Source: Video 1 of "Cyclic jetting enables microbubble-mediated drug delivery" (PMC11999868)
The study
The authors grow a monolayer of human umbilical vein endothelial cells (HUVECs) on a thin plastic membrane, let single phospholipid-coated gas microbubbles float up against the cells, drive them with one ultrasound pulse, and film from the side at very high speed. Whether a model drug, propidium iodide, enters the cell is checked separately by fluorescence.

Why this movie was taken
It shows one bubble, about 3 µm in resting radius, touching an endothelial cell during a pulse of 1 MHz, 60 kPa, 20 cycles (one cycle lasts 1 µs), with a ramped amplitude. This is the lower of two pressures applied to this same bubble. Ultrasound comes from below; the cells and their plastic support are on the upper side. Single bright-field panel, no fluorescent marker. 10 million frames per second (0.1 µs apart), printed clock from 0.1 to 20.0 µs. Field of view 40 × 40 µm, about 0.16 µm per pixel; no scale bar.

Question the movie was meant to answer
How do the size, shape and position of the bubble change during the pulse at this pressure, and what happens to the cell it touches?

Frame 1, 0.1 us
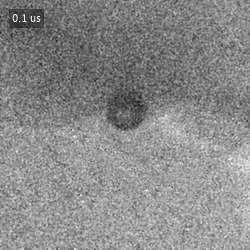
The endothelial cell is resting against a gas microbubble that the ultrasound has not yet visibly set in motion. HUVECs model the lining of a blood vessel. Their plasma membrane, a lipid bilayer only nanometres thick and backed by an actin cortex, keeps out propidium iodide, and in general such a barrier must be breached or bypassed for a drug of this kind to enter. The bubble's compressible gas core lets it shrink and swell with each pressure cycle, while its phospholipid shell stabilises it and stiffens and damps that motion. Buoyancy has brought it up against the cell, so its pulsation should push and pull on the membrane at the contact. The experiment asks whether 20 cycles at 60 kPa produce only gentle, spherical breathing or a distorted bubble that loads the cell locally.

At 0.1 µs the bubble is round and about 6.4 µm across, matching its resting radius of about 3 µm, so the ramped pulse has probably had little effect yet. Its upper side merges with the darker, sloping band of cell and support, consistent with contact, and the cell outline shows no obvious indentation. Bright field cannot resolve the membrane itself, so its integrity is not shown here.

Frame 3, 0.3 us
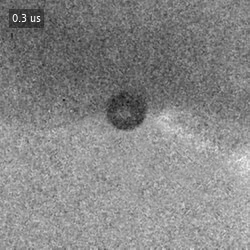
The bubble and the endothelial cell are still essentially at rest. Over these 0.2 µs, a fifth of an acoustic cycle, the bubble stays round, about 6.4 µm across and in the same place against the cell, with no change larger than the frame-to-frame noise. Its rim looks crisper by 0.3 µs, but the whole image varies in contrast, so this is not evidence of compression.

Either the wave has not yet reached the bubble, or the first part of the ramp drives a radius change below what this camera can resolve (a pixel is about 0.16 µm, some 5% of the radius). The cell outline beside the contact has not visibly moved either, so there is no sign yet of pushing or pulling on the cell. These frames therefore serve as the resting reference for any later pulsation, loss of roundness or indentation of the cell.

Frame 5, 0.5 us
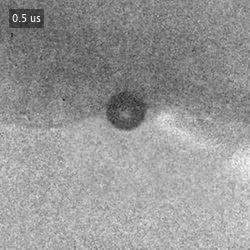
The bubble is still not pulsating measurably, and the endothelial cell it touches shows no response. At 0.5 µs the bubble remains round, about 6.4 µm across and in the same place against the cell. The cell's lower outline on either side has not shifted; it only stands out better because the whole image is brighter and less grainy.

The record now spans nearly half an acoustic cycle, long enough for a strongly driven bubble to show a clear swelling or shrinking phase, and none appears. This strengthens the earlier reading that the pulse has either not arrived or is so early in its ramp that any radius change is under about a pixel. Any load on the membrane and its actin cortex from pulsation is therefore probably still very small, although bright field cannot measure that force directly.

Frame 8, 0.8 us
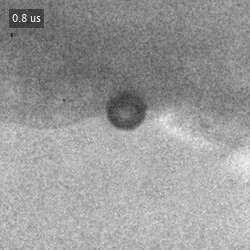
The bubble and the endothelial cell still show no measurable response. From 0.5 to 0.8 µs the bubble stays round, about 6.3 to 6.4 µm across and against the same spot on the cell. The cell's lower edge keeps its gentle curve on both sides of the contact; it is only easier to trace because the image is less grainy.

The record now covers 0.7 µs, most of one acoustic cycle. If the wave were already driving the bubble appreciably, some of these frames should have caught it swollen or shrunken, so a missed phase is an unlikely explanation. The pulse has probably either not reached the bubble or is still so weak in its ramp that the gas core and lipid shell move by less than about a pixel. Without visible pulsation there is no sign of cyclic pushing or pulling on the membrane and cortex, though sub-pixel motion cannot be excluded.

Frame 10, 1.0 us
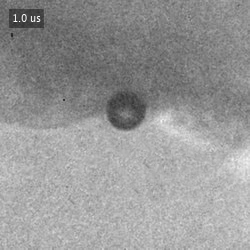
The bubble and the endothelial cell remain at rest within the resolution of the movie. Through 1.0 µs the bubble stays round, about 6.3 µm across, with its upper side still merged into the cell band. The cell's lower edge keeps the same curve on both sides of the contact, and the brightness changes beside the bubble are no larger than the flicker between frames.

The record now spans 0.9 µs, almost one full acoustic cycle, with no swelling or shrinking larger than about a pixel. This supports the earlier reading that the wave has either not arrived or is still very weak in its ramp, but the images cannot tell these apart. The membrane and its cortex are therefore probably carrying little beyond the steady buoyant push of the bubble, which is tiny for a bubble of this size.

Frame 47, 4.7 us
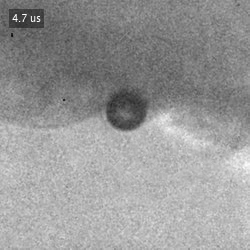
The microbubble has started breathing against the endothelial cell, and the ramp is already driving it hard. Its first visible response is compression: from about 2.7 µs it shrinks to 5.7 µm across at 2.9 to 3.0 µs, swells to about 6.7 µm at 3.4 to 3.5 µs, then shrinks to about 5.2 µm at 4.0 µs and swells to about 7.0 µm at 4.4 to 4.5 µs. It is shrinking again at 4.7 µs, about 6.5 µm across. Each cycle is larger than the last and takes about 1 µs, as expected if the 1 MHz wave is squeezing the gas core.

The bubble stays close to round, with its centre steady to within about a pixel, and shows no clear lobes or jet. Its swelling is nearly as large as its shrinking in both cycles, so the lipid shell does not hold it to compression-only behaviour here (in other coated bubbles that term is kept for expansion under half the compression, PMC5501608).

The bubble wall moves about 1 µm in 0.4 to 0.5 µs, so the membrane and cortex at the contact are probably being pushed and pulled every cycle. Even so, the cell outline beside the contact keeps its resting curve, showing no lasting indentation. Any deformation at the contact itself is hidden by the dark cell band, and poration cannot be judged here.

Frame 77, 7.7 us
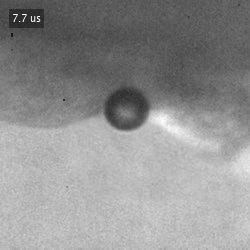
The bubble's breathing has become unstable in shape: around its smallest size it no longer stays spherical, then rounds up as it swells. The distortion is first faintly visible just after the collapses at 5.1 to 5.2 and 6.1 to 6.2 µs, and is clear by 7.1 µs. The bubble falls to about 4.7 µm across at 7.0 µs, and at 7.1 to 7.2 µs it is a rounded triangle, broad toward the endothelial cell and narrowed on the fluid side. It is close to round again at its maximum of about 7.6 to 7.9 µm at 7.5 µs.

Swelling and shrinking have both grown with the ramp and stay nearly equal. The taper returns every cycle with the same orientation. A parametric surface mode at half the drive frequency would flip each cycle, as it does in larger free bubbles (PMC13594964), so here the distortion is probably locked to the drive and imposed by the cell or its support on one side. A small internal feature at 7.3 µs could be an infolding or lensing by the distorted surface; a jet is not established.

The load on the membrane is probably becoming less uniform. The bubble's centre has shifted toward the cell by at most about 0.3 µm, close to the measurement limit, and the cell outline keeps its resting curve, so no lasting deformation shows.

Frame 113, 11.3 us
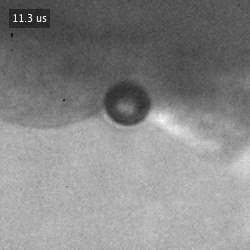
The microbubble is now both more violently distorted and pressed toward the endothelial cell, with a clear net drift. It swells to about 8 µm across at 10.5 µs, then collapses to about 4.3 µm by 10.9 µs. At 11.0 to 11.1 µs it rebounds as a broad-topped shape tapering to a point on the fluid side, rounding up again by 11.3 µs. This cell-facing flattening, now stronger, has recurred in the same orientation at every collapse, so it still looks locked to the drive and set by the boundary. Dark and bright internal structure during rebound could be an inward fold or jet, or lensing by the lobes.

The collapse is also becoming lopsided: from 10.5 to 10.9 µs the fluid-side wall travels about 2.0 µm and the cell-side wall about 1.4 µm, probably because the cell and its support restrict flow on their side.

At matching size and shrinking phase, the bubble's centre at 10.7 µs lies about 0.5 µm nearer the cell than at 7.7 µs. Radiation force from below and attraction to the boundary could both drive this; in soft gels, radiation force can press a single bubble into the material (PMC7605868, at higher pressure and much longer pulses). The bubble is probably indenting the soft cell, but the dark band hides the contact, and the cell outline beside it is unchanged.

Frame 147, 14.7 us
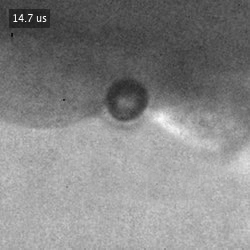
The bubble keeps creeping toward the endothelial cell while collapsing into a non-spherical shape. At the same point of the rebound, 14.3 against 11.3 µs, its centre lies roughly 0.7 µm closer, so the drift continues at the same pace or slightly faster, a little over 0.2 µm per cycle. The cell's viscous cytoplasm and cortex probably recover too slowly to push it back between cycles, letting an indentation deepen, though the contact remains hidden.

The bubble swells to about 8 µm by 14.5 µs, hardly more than before, so its growth has levelled off. The collapse at 13.9 µs leaves a triangle about 4 to 4.5 µm across, broad toward the cell and tapered toward the fluid. At 14.0 µs it has uneven lobes and small bright internal spots, then it rounds up by 14.4 µs. The same taper has returned each cycle without flipping, which supports a drive-locked distortion oriented by the boundary. The spots could mark folding, a jet or lensing.

As the bubble retreats it leaves in view a faint grey patch near its original fluid-side edge. The patch neither moves nor darkens from cycle to cycle, so it is not material building up; it could be cell surface in the line of sight, shed shell lipid or an afterimage.

The cell outline away from the contact is unchanged, and poration still cannot be judged.

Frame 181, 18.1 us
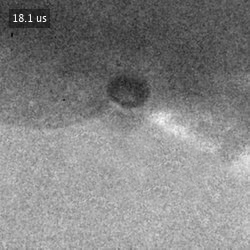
The microbubble keeps working its way toward the endothelial cell late in the record, and its collapse has become increasingly lopsided. At matched phase and size (about 6.6 to 6.8 µm across, 17.7 against 14.7 µs), its centre lies roughly 0.7 µm nearer the cell, so the drift has not slowed, although peak size holds near 8 µm. Any indentation of the viscous cell is therefore probably still deepening.

From 17.5 to 17.9 µs the fluid-side wall travels about 2.9 µm but the cell-side wall only about 1.4 µm, extending an asymmetry that was already present, as expected if cell and support restrict flow on that side. The bubble is crushed to about 4.2 by 3.4 µm, then rebounds by 18.1 µs as an oblique, flattened shape, about 6.9 by 5.3 µm. The fluid-side taper was still present, though skewed, at 15.9 to 16.1 µs and is not evident from about 17 µs; flattening along the axis toward the cell now dominates, so the distortion has probably changed form. No jet is resolved, and the image is noisier here.

The cell outline away from the contact is unchanged; membrane integrity remains untested here.

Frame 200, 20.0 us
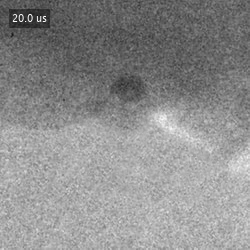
The microbubble is still being driven hard when the record ends, repeating a lopsided collapse against the endothelial cell while it edges deeper toward it. It swells to a round 7.8 µm by 19.4 µs, slightly below its earlier peaks of about 8 µm, then by 19.9 µs is crushed to about 4.8 by 3.4 µm, flattened along the axis toward the cell. The fluid-side wall again travels about 2.7 µm and the cell-side wall about 1.7 µm, so the asymmetry persists.

At 20.0 µs it rebounds flattened, about 5.8 by 4.6 µm, without the earlier fluid-side taper or a resolvable jet, though the image is noisy. Between similar rebounds at 18.1 and 19.1 µs its centre moves a few tenths of a micrometre cellward. At matched phase its centre at 19.7 µs lies about 3 µm nearer the cell than at 4.7 µs, roughly one resting radius.

The compressed bubble lies entirely within the dark cell band in side view, some 2 µm past the cell outline beside the contact, consistent with a deepening indentation, though the contact stays hidden. The cell outline farther away holds its curve, so visible deformation is at most local. Recovery after the pulse is not recorded, and whether the membrane opened needs the propidium iodide check.

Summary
A gas microbubble turned ultrasound pressure into local motion against an endothelial cell. It stayed at rest, about 6.3 µm across, until it first shrank at about 2.7 µs, so the still early frames preceded any visible drive. It then breathed once per 1 µs cycle, growing with the ramp to 5.2–7.0 µm across in a near-spherical cycle at 4.0–4.5 µs, with swelling and shrinking nearly equal. From about 5.1 µs faintly, and clearly by 7.1 µs, each collapse lost its roundness, broad toward the cell and tapered toward the fluid, always in the same orientation. Expansion levelled off near 8 µm by about 8.5 µs. From about 7–8 µs the bubble also crept cellward, a little over 0.2 µm per cycle once established, and collapse became lopsided from about 9–11 µs, with the fluid-side wall travelling further. The cell and its support probably restrict flow on their side, while radiation force and attraction to the boundary push the bubble in. A viscous cell would recover too slowly between cycles, so indentation probably accumulates. The more distant cell outline held its curve throughout.

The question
The movie answers the bubble part clearly and the cell part only partly. Size oscillates at 1 MHz, from roughly 8 µm across when swollen to about 4.8 by 3.4 µm when crushed (19.4–19.9 µs). Shape goes from near-spherical (to about 5 µs) to a three-lobed distortion that repeats every cycle (about 5–16 µs), then flattening along the axis toward the cell (about 17–20 µs). It does not flip between cycles, as a parametric surface mode at half the drive frequency does in larger free bubbles (PMC13594964), so it is probably locked to the drive and imposed by the boundary. No jet is resolved, but internal spots during rebound (10.0–14.0 µs) leave folding or jetting possible. At matched phase the centre moves about 1.7 µm cellward between 4.7 and 14.7 µs, and about 3 µm, one resting radius, by 19.7 µs. Indentation is inferred because the contact is hidden, and poration is not tested. With onset at 2.7 µs, a 20-cycle pulse would outlast the record.

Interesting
First, a faint grey patch lies near the bubble's original fluid-side limit. It is first seen at the collapses of about 6–8 µs and keeps the same place and brightness to the end. In the 160 kPa movie of the same bubble it also remains, unchanged, for many microseconds after the bubble has moved away, so it is not diffraction from the bubble and does not build up. It could be cell surface in the line of sight, deposited shell lipid, or a sensor afterimage of the resting bubble. I am sure of the patch but not of its identity. A fluorescent shell, a membrane dye and a frame of the cell without a bubble would separate these.

Second, the cellward creep begins several cycles after breathing does, and does not slow although peak size levels off. The cell may be yielding or failing to recoil. I am confident of the drift, not its cause. Softening the cortex with latrunculin, using bare plastic, and filming recovery would test it.

Third, strong distortion leaves the neighbouring outline unchanged to about a pixel, so the load may be confined to the contact. It might trigger mechanosensitive calcium entry without poration; this is a guess. Calcium imaging with propidium iodide, with and without Piezo1 knockdown, would test it.

